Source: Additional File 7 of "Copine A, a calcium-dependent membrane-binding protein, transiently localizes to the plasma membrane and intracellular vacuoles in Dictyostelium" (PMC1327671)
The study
The authors identify copine genes in the amoeba Dictyostelium discoideum and study one of them, cpnA. Copines are soluble proteins with two C2 domains, a type of domain known to bind phospholipids. The authors follow GFP-tagged CpnA in live and fixed cells.

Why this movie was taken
It is one condition of a live-cell disruption assay, in which water and strong laser light are used to damage the plasma membrane. Wildtype-strain (NC4A2) cells overexpressing GFP-CpnA were placed on glass-bottom dishes in water with 2 mM EGTA, which chelates calcium. The other conditions, filmed separately, are GFP-CpnA cells in water without EGTA and cells expressing GFP alone in water. Single-panel, greyscale confocal time-lapse; bright signal is GFP-CpnA, and expression level varies between cells. 60× water-dipping objective, argon laser at 100% transmittance, one image every 2.5 s, shown at 2 images per second. No clock or scale bar; some file frames are duplicates.

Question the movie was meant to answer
Where is the GFP-CpnA signal over time as the cells are scanned with calcium chelated?

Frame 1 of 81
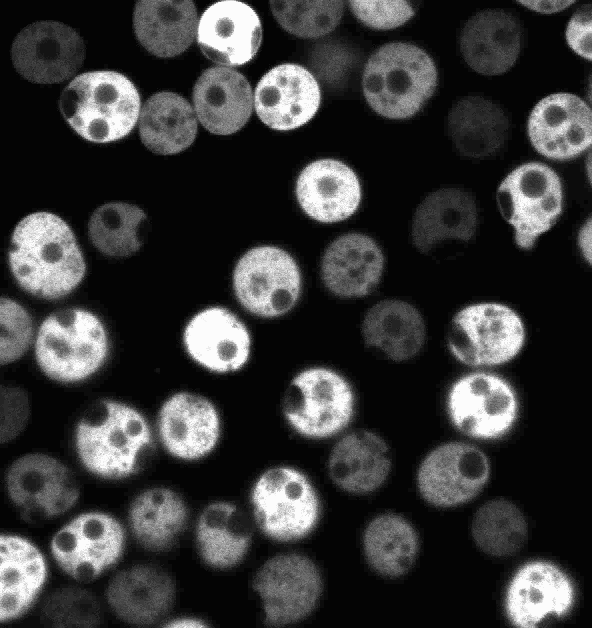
These Dictyostelium amoebae are still intact, and their GFP-CpnA is spread through the cytosol with no rim at the plasma membrane or around any internal compartment. That fits a soluble protein whose two C2 domains are not engaged with lipid. In many C2 proteins, calcium bridges the domain to acidic phospholipids, and in other work a calcium ionophore moves Dictyostelium copines from cytosol to membranes [PMC6048903].

The cells sit in water, so water enters by osmosis. Dictyostelium normally collects it in contractile vacuoles and expels it at the surface. Here most cells have rounded up, and large, nearly black bays pressed against the cell edge are probably swollen contractile vacuoles, or in some cases blebs that the cytosol has not filled. Several bays keep a thin line of cytosol on their outer side, which favours vacuoles there. The smaller dark discs deeper inside are vesicles, likely endosomes, and the greyer ones may be nuclei: in fixed cells GFP-CpnA was never seen in the nucleus [PMC6048903]. Without a marker I can't assign each one. Brightness differences between neighbours reflect expression level.

Strong laser scanning should now stress and eventually breach the plasma membrane. Normally a breach lets external calcium in, but EGTA removes most of it, leaving chiefly internal stores. The test is whether CpnA still moves to membranes, stays cytosolic, or simply leaks out.

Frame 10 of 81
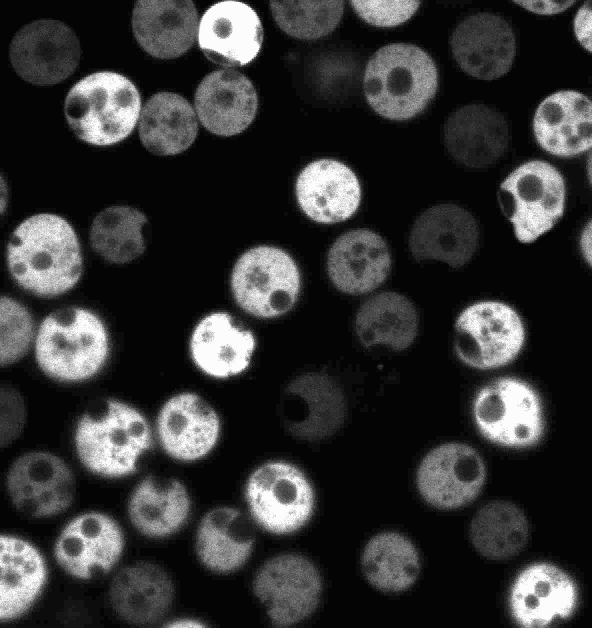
Individual cells are now rupturing, and their GFP-CpnA escapes instead of moving to membranes. Three cells fail one after another, the first about 15 s into the movie. The second, a strong expressor near the top, swells a nearly black compartment at its edge within two images and is empty in the next, so a filling vacuole may have helped strain its membrane. The latest, a strong expressor in the middle of the group, goes from full brightness to a faint ghost between consecutive images, still enclosing its dark peripheral vacuole, with a few specks outside that are probably expelled cytoplasm. Bleaching can't explain this, because equally illuminated neighbours keep their signal. A sudden breach emptying freely diffusing protein fits better.

No bright rim remains on the fresh ghost or on the earlier two, each caught as a faint disc. So most CpnA was not membrane-bound, as expected if its C2 domains need calcium and EGTA blocks entry from outside. A brief or weak binding could be missed at this sampling rate.

The surviving cells stay cytosolic, but several gain or enlarge dark bays at their edges, probably contractile vacuoles filling under osmotic load, though blebs remain possible.

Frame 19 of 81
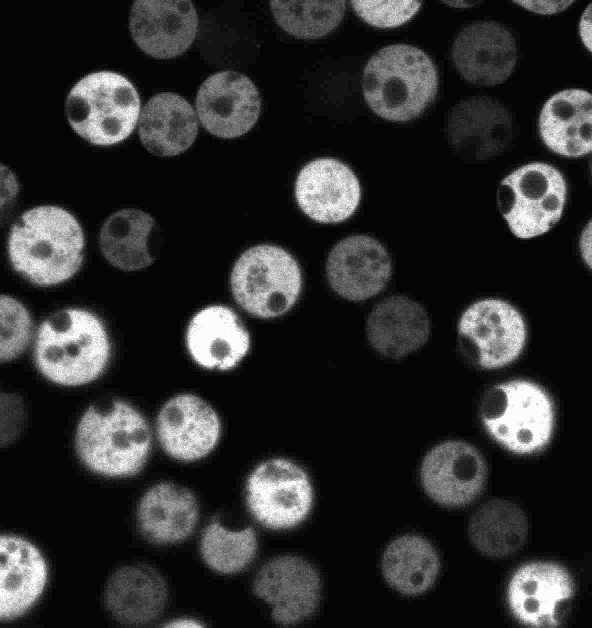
Five more cells rupture and lose their GFP-CpnA, in ones and twos rather than together, so each membrane seems to fail at its own threshold. A moderately bright cell in the lower-left cluster becomes a ghost still outlining a dark compartment, then is almost gone one image later. The brightest cell at the top goes late in the interval, and three dim expressors also fail, so neither high nor low expression spares a cell. The earlier central ghost has vanished too. With no lasting rim or membrane outline, little CpnA stays bound after a breach, as expected if calcium is too scarce to engage its C2 domains.

The intact cells keep CpnA cytosolic. Some of their dark edge bays now close and the cells round out, while another cell's bay deepens. This mix of filling and emptying strengthens the contractile-vacuole reading, though cytosol flowing into blebs could also close a bay. Many cells are probably still regulating their water.

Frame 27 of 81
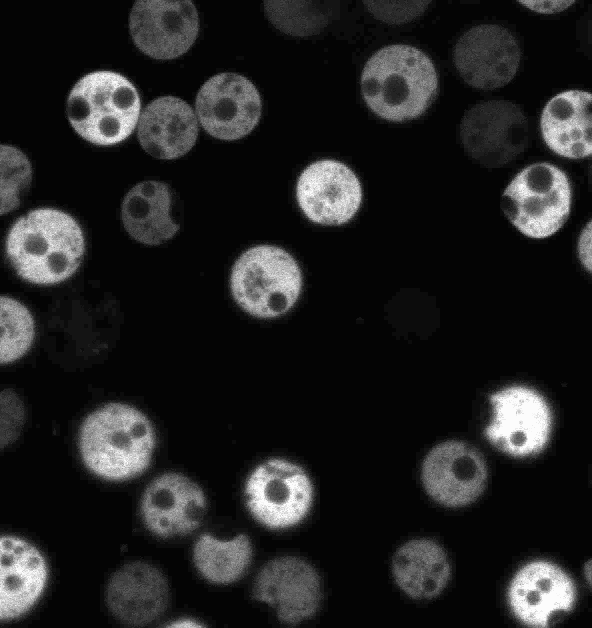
GFP-CpnA keeps escaping as roughly ten more cells breach, still in ones and twos. The brightest cell near the centre empties first, a large bright cell on the left goes late, and several dim expressors fail too.

One cell beside the lower-left cluster is caught partway. Its signal has fallen to an even, intermediate level, its dark compartments have lost contrast, and a faint haze spreads from one side. One image later only a ghost remains. This probably shows soluble CpnA diffusing out through a localized breach within seconds. The left-hand cell also leaks from one side before it empties. Its ghost still surrounds dark vesicles without continuous bright rims, but a small bright fleck beside one vesicle persists as the rest empties, so a trace of CpnA may stay bound or trapped. In other work, roughly 8 to 16% of GFP-CpnA still sedimented with membranes, and other insoluble material, in EGTA [PMC6048903]. Most CpnA therefore leaves without visibly accumulating on either plasma or vesicle membranes, consistent with calcium too scarce to engage its C2 domains.

The survivors keep CpnA cytosolic. Some gain or enlarge round internal compartments, while one cell's edge bay closes, so vacuole filling and emptying probably continues, although shifts in focal plane could contribute.

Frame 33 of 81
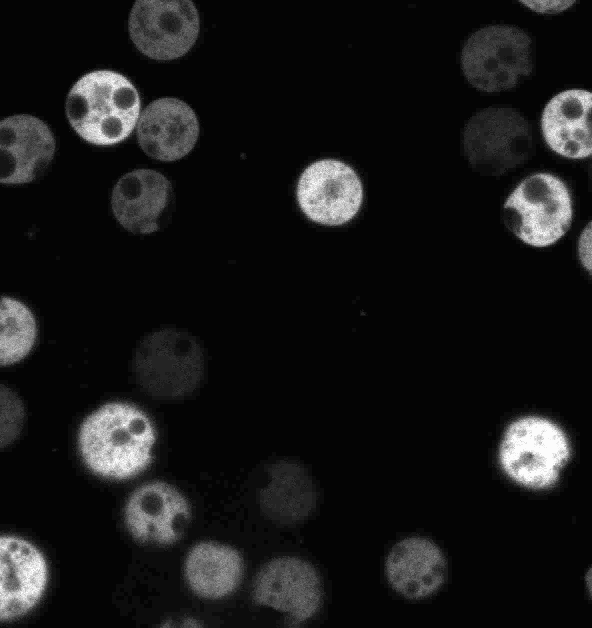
GFP-CpnA continues to leak from about ten more cells that breach singly or in small groups, and none visibly gathers it at membranes first. The bright cell with the large central compartment shows the clearest exit: haze spreads from one side while it still holds much of its signal, and one image later it is an even, rimless ghost. That supports a localized breach emptying a mostly soluble pool. The large bright cell at the left passes through an even, intermediate level, while the one at lower right dims with its dark compartments still outlined. The speed and order of leakage probably depend on breach size.

A dim cell and a very bright one on the right also sharpen into view, so cells are probably settling into focus. The bright one may have replaced a ruptured cell or be the same cell returning, so disappearance alone does not prove lysis.

Survivors keep CpnA cytosolic. One bottom cell closes its edge bay and rounds up, consistent with vacuole discharge or cytosol refilling a bleb.

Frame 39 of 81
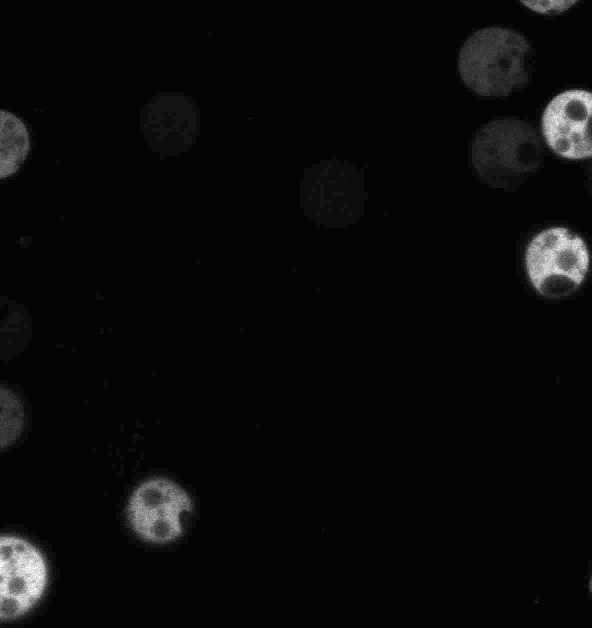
About thirteen more cells lose their GFP-CpnA, leaving only about nine of some 22 intact, the fastest loss so far, and none shows the protein gathering at a membrane first. The bright central cell drops from full signal to an even, intermediate level in one image, with a haze on one side, and is a faint ghost by the next. The very bright cell at lower right empties the same way and loses its compartment outlines, so those vesicles probably burst, though they may have left focus.

The bright lower-left cell drains over several images, dimming first on the side where haze spreads, its dark compartments still outlined without bright rims. These differing rates again suggest breaches of different sizes. In both patterns, CpnA behaves as a soluble pool, as expected if EGTA limits calcium for its C2 domains.

Survivors keep CpnA cytosolic. The bright cell on the right shifts from its place, so its large edge compartment may look different through rolling as much as through filling. One cell at the right edge vanishes unseen, by lysis or drift.

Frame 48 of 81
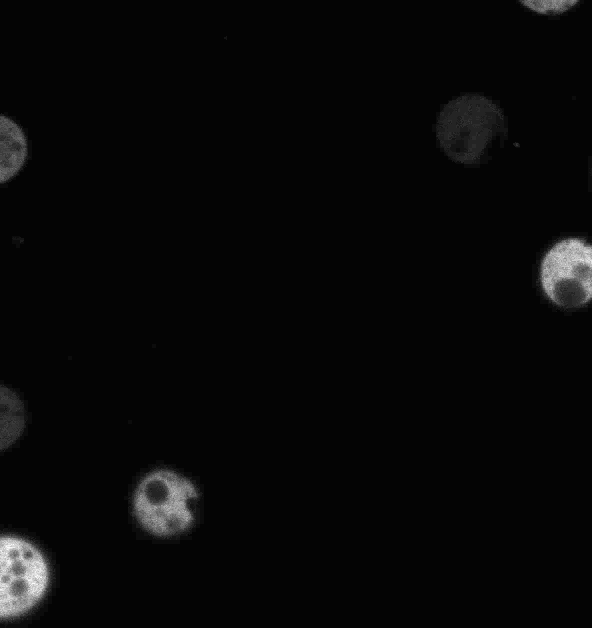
Breaching has slowed: about seven of nine cells survive this interval of some 22 s, where the one before emptied more than half in 15 s. The drop in loss per cell suggests that the remaining cells are more resistant, or receive less light because most are cut by the field border. GFP-CpnA still isn't gathering at membranes.

The three ghosts already emptied lose their last signal within an image or two. The bright cell at the right edge changes outline and its smaller compartments seem to run together. In the next image it is a faint, rimless ghost still outlining a dark compartment, and then it is gone, so it burst in place. Its dim neighbour shifts away at the same moment, perhaps pushed by the outflow.

The dim cell above shows a slower leak: a haze spreads from one side, and by the next image it has gone. This again looks like a localized breach releasing soluble CpnA.

The survivors stay cytosolic, with no bright rims on their compartments. The bright right-hand cell's large peripheral compartment becomes rounder, and a thin band of cytosol separates it from the surface, which favours a swollen vacuole over an unfilled bleb. The lower cell's edge bay persists while one internal compartment becomes rounder and more distinct, through filling, fusion or rolling.

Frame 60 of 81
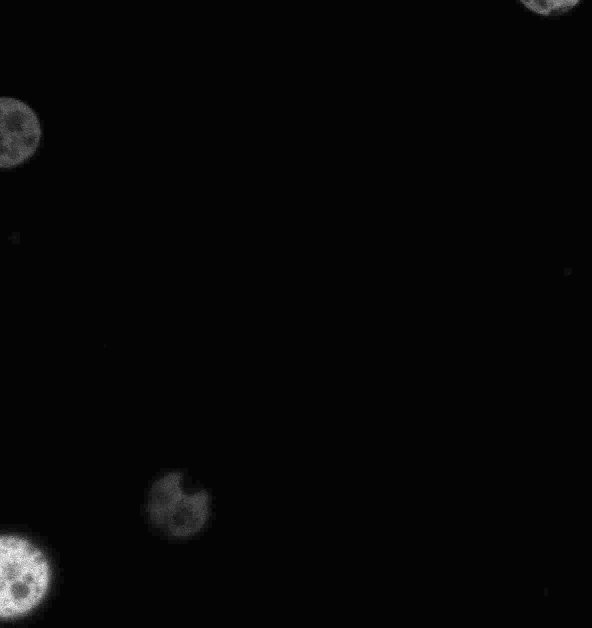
Three more cells breach, and GFP-CpnA again leaves without first gathering at a membrane. The bright right-hand cell is still evenly cytosolic in one image and in the next is a faint, rimless ghost whose large compartment remains as a dark notch; then only a shapeless trace and a speck are left. A dim cell at the left edge drops in that same image and then vanishes. The lower cell is caught partway: its CpnA has dropped sharply, its compartments have lost contrast and show no bright rims, and a notch now indents its edge. Its intact neighbours hold their signal, so leakage fits better than bleaching. The dim cell at upper right disappears between two images almost without a ghost, by lysis or a loss of focus.

Before bursting, the right-hand cell's large compartment pressed closer to the surface, and the cytosol outside it thinned to a very faint line. That fits a vacuole meeting the plasma membrane, though a bleb cannot be excluded.

The few survivors, including the very bright lower-left cell, keep CpnA in the cytosol around dark vesicles, consistent with calcium staying too low to engage its C2 domains.

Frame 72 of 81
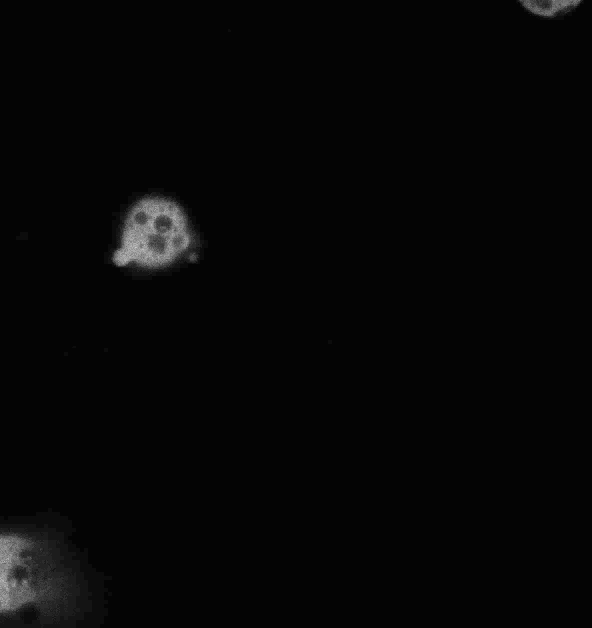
The very bright lower-left cell, long the most resistant, now breaches, and its GFP-CpnA streams out of one side without first collecting at a membrane. It was intact one image earlier. Now a broad haze fans into the water and the cytosol is dimmest next to it, the clearest sign yet that a soluble pool drains through a localized breach. The dark compartments still lack bright rims, and one dark disc sits at the edge of the leak, perhaps a vesicle being expelled. The dim left-hand cell emptied the same way earlier, and the notched cell is gone.

Meanwhile a new cell settles into focus. Its small rounded protrusions sharpen before the body, so they probably reach the glass first. They are evenly filled with CpnA, as in blebs or short pseudopods, and its vesicles are unrimmed. The top-edge cell remains cytosolic, consistent with calcium too scarce for C2-domain binding.

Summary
These Dictyostelium amoebae carry GFP-CpnA as a mostly soluble cytosolic protein while they face osmotic swelling and laser damage. C2 domains often need calcium to bind acidic phospholipids, so EGTA should limit recruitment by outside calcium. Times take each file frame as 2.5 s.

At the start, some forty intact cells hold CpnA in the cytosol around dark compartments. The first breach shows at frame 7 (15 s). Breaches continue singly or in small groups, fastest between frames 33 and 39 (80 to 95 s), when about 22 intact cells fall to nine, then slow, leaving about seven at frame 48 (118 s). Until then many cells change their dark edge compartments, probably contractile vacuoles, blebs or both.

Each breach empties CpnA abruptly, or over a few images, often through one side. At frame 72 (178 s) a long-resistant cell is draining, while a newly arrived cell and a top-edge cell remain cytosolic. At the end (frame 81, 200 s) only the new arrival is left. I saw no convincing recovery; some disappearances may be drift.

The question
With calcium chelated, GFP-CpnA stays in the cytosol until a cell breaches, then leaves into the surrounding water. I saw no accumulation at the plasma membrane or around vesicles beyond occasional small flecks in a ghost. In well-outlined ghosts the edge is no brighter than the interior (about 0.8 to 1.0 times), and they fade, most within one to three images.

The study's other two movies show what this means. In water without EGTA, intact cells are also cytosolic, but ruptured cells keep bright plasma-membrane rims (about 2 to 8 times the interior) and ringed vesicles for many images. GFP alone empties to rimless ghosts (about 1.0 to 1.1 times). So the rims depend on CpnA and appear only when calcium is not chelated. Cell fractionation agrees: CpnA pellets with membranes in calcium, but only about 8 to 16% does so in EGTA [PMC6048903].

The movie answers where the signal goes clearly, within limits: weak or brief binding could be missed at 2.5 s sampling, under bright cytosol or in faint ghosts. The comparison makes a calcium requirement likely, but calcium itself was not imaged and each condition is one movie.

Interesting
1. Most survivors at frame 48 are cut by the field border, and loss per cell drops after frame 39. Partly scanned cells may receive less light, making laser dose a main cause of lysis; sturdier cells simply outlasting the rest is the alternative. Moderately sure; drift brings cells in too. Scan only some cells and compare lysis, with a membrane-impermeant dye and several laser powers.

2. Some cells drain from one side over several images, without visible resealing; others empty almost at once. Breach size could explain this, and EGTA probably prevents repair: laser-wounded Dictyostelium fail to close wounds without external calcium, and most rupture within minutes [PMC5964096]. Confident of the leak patterns, less sure about repair here. Make calibrated laser wounds with and without calcium, following dye entry and CpnA, to see whether CpnA arrives before or after a wound closes.

3. Edge compartments open and close in cells that keep their CpnA (frames 1 to 33), and one cell swells a new edge compartment just before it bursts (frames 6 to 8). Water expulsion may therefore continue under EGTA, but blebs or rolling could look similar. Moderately sure of vacuoles in some cells. In other work, cells lacking CpnA make oversized contractile vacuoles that empty late [PMC7262877]. Film in three dimensions with contractile-vacuole and plasma-membrane markers, varying osmolarity.

